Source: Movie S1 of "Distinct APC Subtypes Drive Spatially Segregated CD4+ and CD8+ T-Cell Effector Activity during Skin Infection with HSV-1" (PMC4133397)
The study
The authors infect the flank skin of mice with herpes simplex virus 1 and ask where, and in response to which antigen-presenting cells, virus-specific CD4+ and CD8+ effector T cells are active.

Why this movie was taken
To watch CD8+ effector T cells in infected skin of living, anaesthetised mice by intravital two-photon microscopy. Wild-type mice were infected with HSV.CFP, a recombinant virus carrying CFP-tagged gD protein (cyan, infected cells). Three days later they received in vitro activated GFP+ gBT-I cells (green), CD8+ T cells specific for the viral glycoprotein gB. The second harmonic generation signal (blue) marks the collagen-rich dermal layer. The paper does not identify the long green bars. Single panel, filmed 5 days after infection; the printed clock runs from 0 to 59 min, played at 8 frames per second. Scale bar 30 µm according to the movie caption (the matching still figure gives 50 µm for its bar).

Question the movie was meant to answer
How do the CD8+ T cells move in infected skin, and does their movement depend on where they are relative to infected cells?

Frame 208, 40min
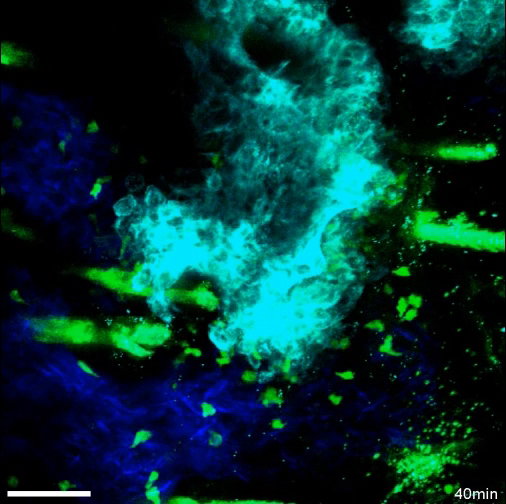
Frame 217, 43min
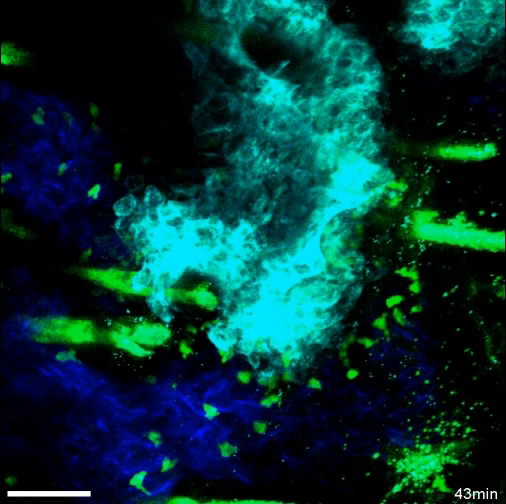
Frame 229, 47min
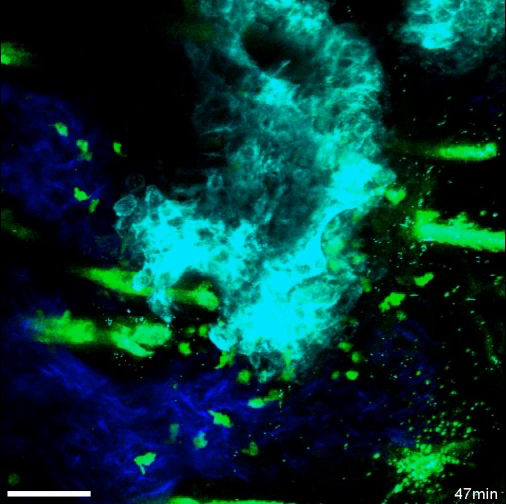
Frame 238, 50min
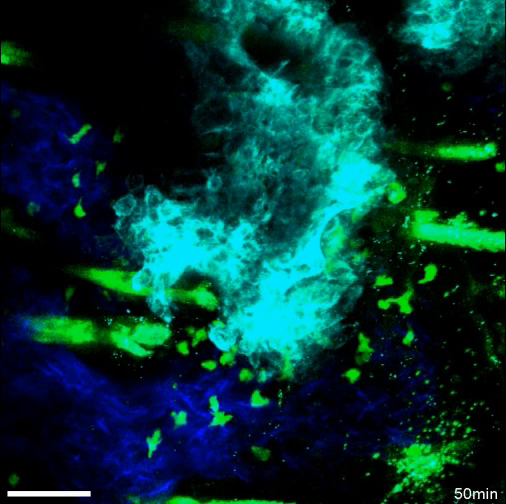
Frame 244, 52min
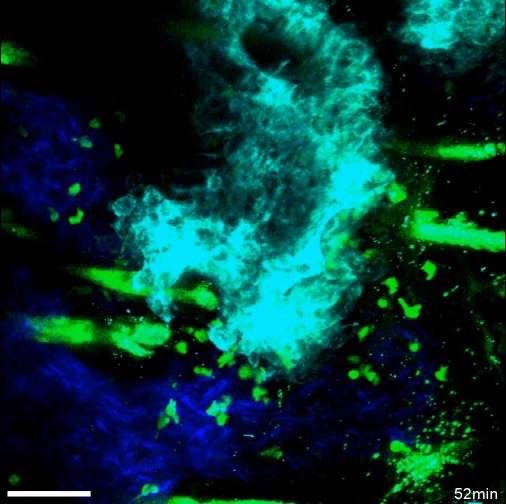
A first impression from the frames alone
T-cell bodies close on a rounded infected body, form a crescent and stay. Frames: T-cell signal brightens above and below a rounded gD body from 40 to 43 min, forms a crescent by 47 min and remains against it to 59 min, while free dermal cells cross many cell lengths. Inference: this is the best candidate for stable engagement, possibly by more than one T cell. The gD body persists, so any effect is slow, non-lytic or absent. Overlap in depth is possible, and gD loss may lag death.

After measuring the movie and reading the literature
T cells settle around a small infected-looking body
In infected mouse skin, virus-specific killer T cells repeatedly come to one tiny virus-marked body at the edge of the lesion and finally stay for at least 15 minutes, but the flat movie cannot show that they truly wrap it, and similar pauses occur away from visible infection.

CD8 T cells in HSV-infected skin slow down beside infected epithelium. Does one event at the lesion edge show something more: several T cells clasping one infected body? First, what could not be tested: depth, antigen specificity, T-cell activation and target death. It is one event in one movie.

The event is real. A small gD-marked body is there from the start. A T cell lies beside it from 0 to about 12 min and leaves, a visit the first reader missed. Later one cell parks at its upper right from about 25 min and another green object appears on its left and lower side at about 32-35 min. Two pieces flank the body at 42-43 min and fuse in projection at 45 min. Green then holds the site to the end, and the body's signal does not fall. Drift and repeated frames do not explain this.

Two details fail. The crescent lasts from about 44 to 53 min and then becomes a cap on one side. And the ring is weak evidence of wrapping: at 45-54 min green over the body's core is at the display ceiling, and a simulated solid cell lying over the body gives the same hollow ring. The flanking pieces before and the cap after suggest side-by-side placement, but without depth.

Is it stable engagement of an infected cell? Only partly supported. Tracks near the lesion are slower than distant ones (9 vs 45 tracks, p=0.001; 7 vs 45 without this complex, p=0.006), as the paper plots. But among long tracks, 4 of 4 near and 7 of 17 far stayed put for 15 min or more (p=0.09; two of the four near are this complex), including a rounded cell in collagen-rich dermis for 23 min. So long dwell is not specific to visible infection. The body is smaller than a T cell and greener than the lesion; it may be a fragment.

A slow or non-lytic effect is not shown. Fifteen minutes is short. Keratinocyte killing is slow (PMC5520949), contacts with doomed cells may occur (PMC7793284), long contact need not mean killing (PMC10371334), and antigen-independent slowing at infection foci is known (PMC3063765).

The source reports slow T cells swarming around infected cells in this very movie, and Fig 7A appears to cut through the site. What is left as new is the description of one instance. Best reading: ordinary local arrest of probably two T cells at an infected edge; contact possible, unproven. Low interest.

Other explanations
1. Overlap in depth, no contact (~25%). For: maximum-intensity projection (Fig 7A legend); Fig 7A side views show T cells mostly alongside or below the CFP mass; core green at the ceiling at 45-54 min as for a cell above or below. Against: flanking pieces at 42-43 min and a side cap at 55-57 min follow the body outline. Not settled.
2. Antigen-independent slowing or physical confinement at the epithelial edge (~35%, compatible with the best explanation). For: 7 of 17 far tracks also dwell >=15 min; polyclonal CD8 T cells slow at Listeria foci too (PMC3063765). Against: lower mean speed near the lesion, which this rival also predicts. No non-specific cells here.
3. The body is not an intact infected cell: fragment, apoptotic body, autofluorescent debris, or a gD-bright part of a larger cell (~45%). For: ~9 px wide; greener than the lesion (G/B ~1.3-1.4 vs ~0.93-1.04 at 0-12 min). Against: the neighbouring body and lobule share part of this colour (1.2-1.37) and are continuous with the lesion; nearby green may tint it.
4. Display drift (<5%): static features do change colour (lower-right debris B 84 to 29; lesion G and B rise), but this cannot make moving, fusing shapes. It does weaken any reading of small brightness changes, including body persistence.

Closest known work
Nearest: PMC4133397 (source, opened in passages and figures): the same movie, slow swarming at infected cells. Left as new: only the description of one event (an earlier visit, then convergence of probably two cells, >=15 min, body signal not lost).
PMC3063765 (opened, passages): effector CD8 T cells at Listeria foci in spleen; antigen-dependent and antigen-independent arrest, stable contacts with infected and non-infected DC. Same: arrest at a focus. Differs: tissue, pathogen, has polyclonal control cells.
PMC7793284 (opened, passages): modelling of Halle et al. MCMV/vaccinia imaging; cells touched more often die more often; survivors' contact durations recorded; 'zombie' contacts confuse reading. Same: several CTL contacts and survival during observation. Differs: other viruses, simulation.
PMC10371334 (opened, passages): Friend virus; long contacts not linked to efficient killing; durations similar for control cells at most times. Same caution on dwell.
PMC5520949 (opened, passages): CTL and keratinocytes; killing slow after prolonged contact, not readily amenable to direct intravital imaging. Differs: OVA, largely in vitro.
PMC4099935 (opened, passages): skin T-cell review; no matching event in passages read.
PMC8410835 (not opened; abstract only): additive sublethal hits on tumour cells.

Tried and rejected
Drift, splices and repeated frames: only triplicated frames, negligible local drift. Colour drift: real, not the cause. Ring coverage as proof of wrapping: rejected, a simulated solid disc reproduces it under clipping. Dwell as proof of engagement: rejected, 7 of 17 far tracks dwell >=15 min, p=0.09 against 4 of 4 near. Occupancy counts a place, not one cell, so the a check track counts are preferred. Scale from speed: 1.0/2.0 µm/min with 30 µm and 1.7/3.3 with 50 µm vs ~2.8/5 in Fig 7B; leans to 50 µm, not decisive because tracking is 2D and fragmentary. T-cell number after fusion cannot be counted. Bright CFP clips green, so T cells over the lesion are under-detected and the near group is small (inference). Topic searches for the Halle, Hickman and Zaid papers did not return them.

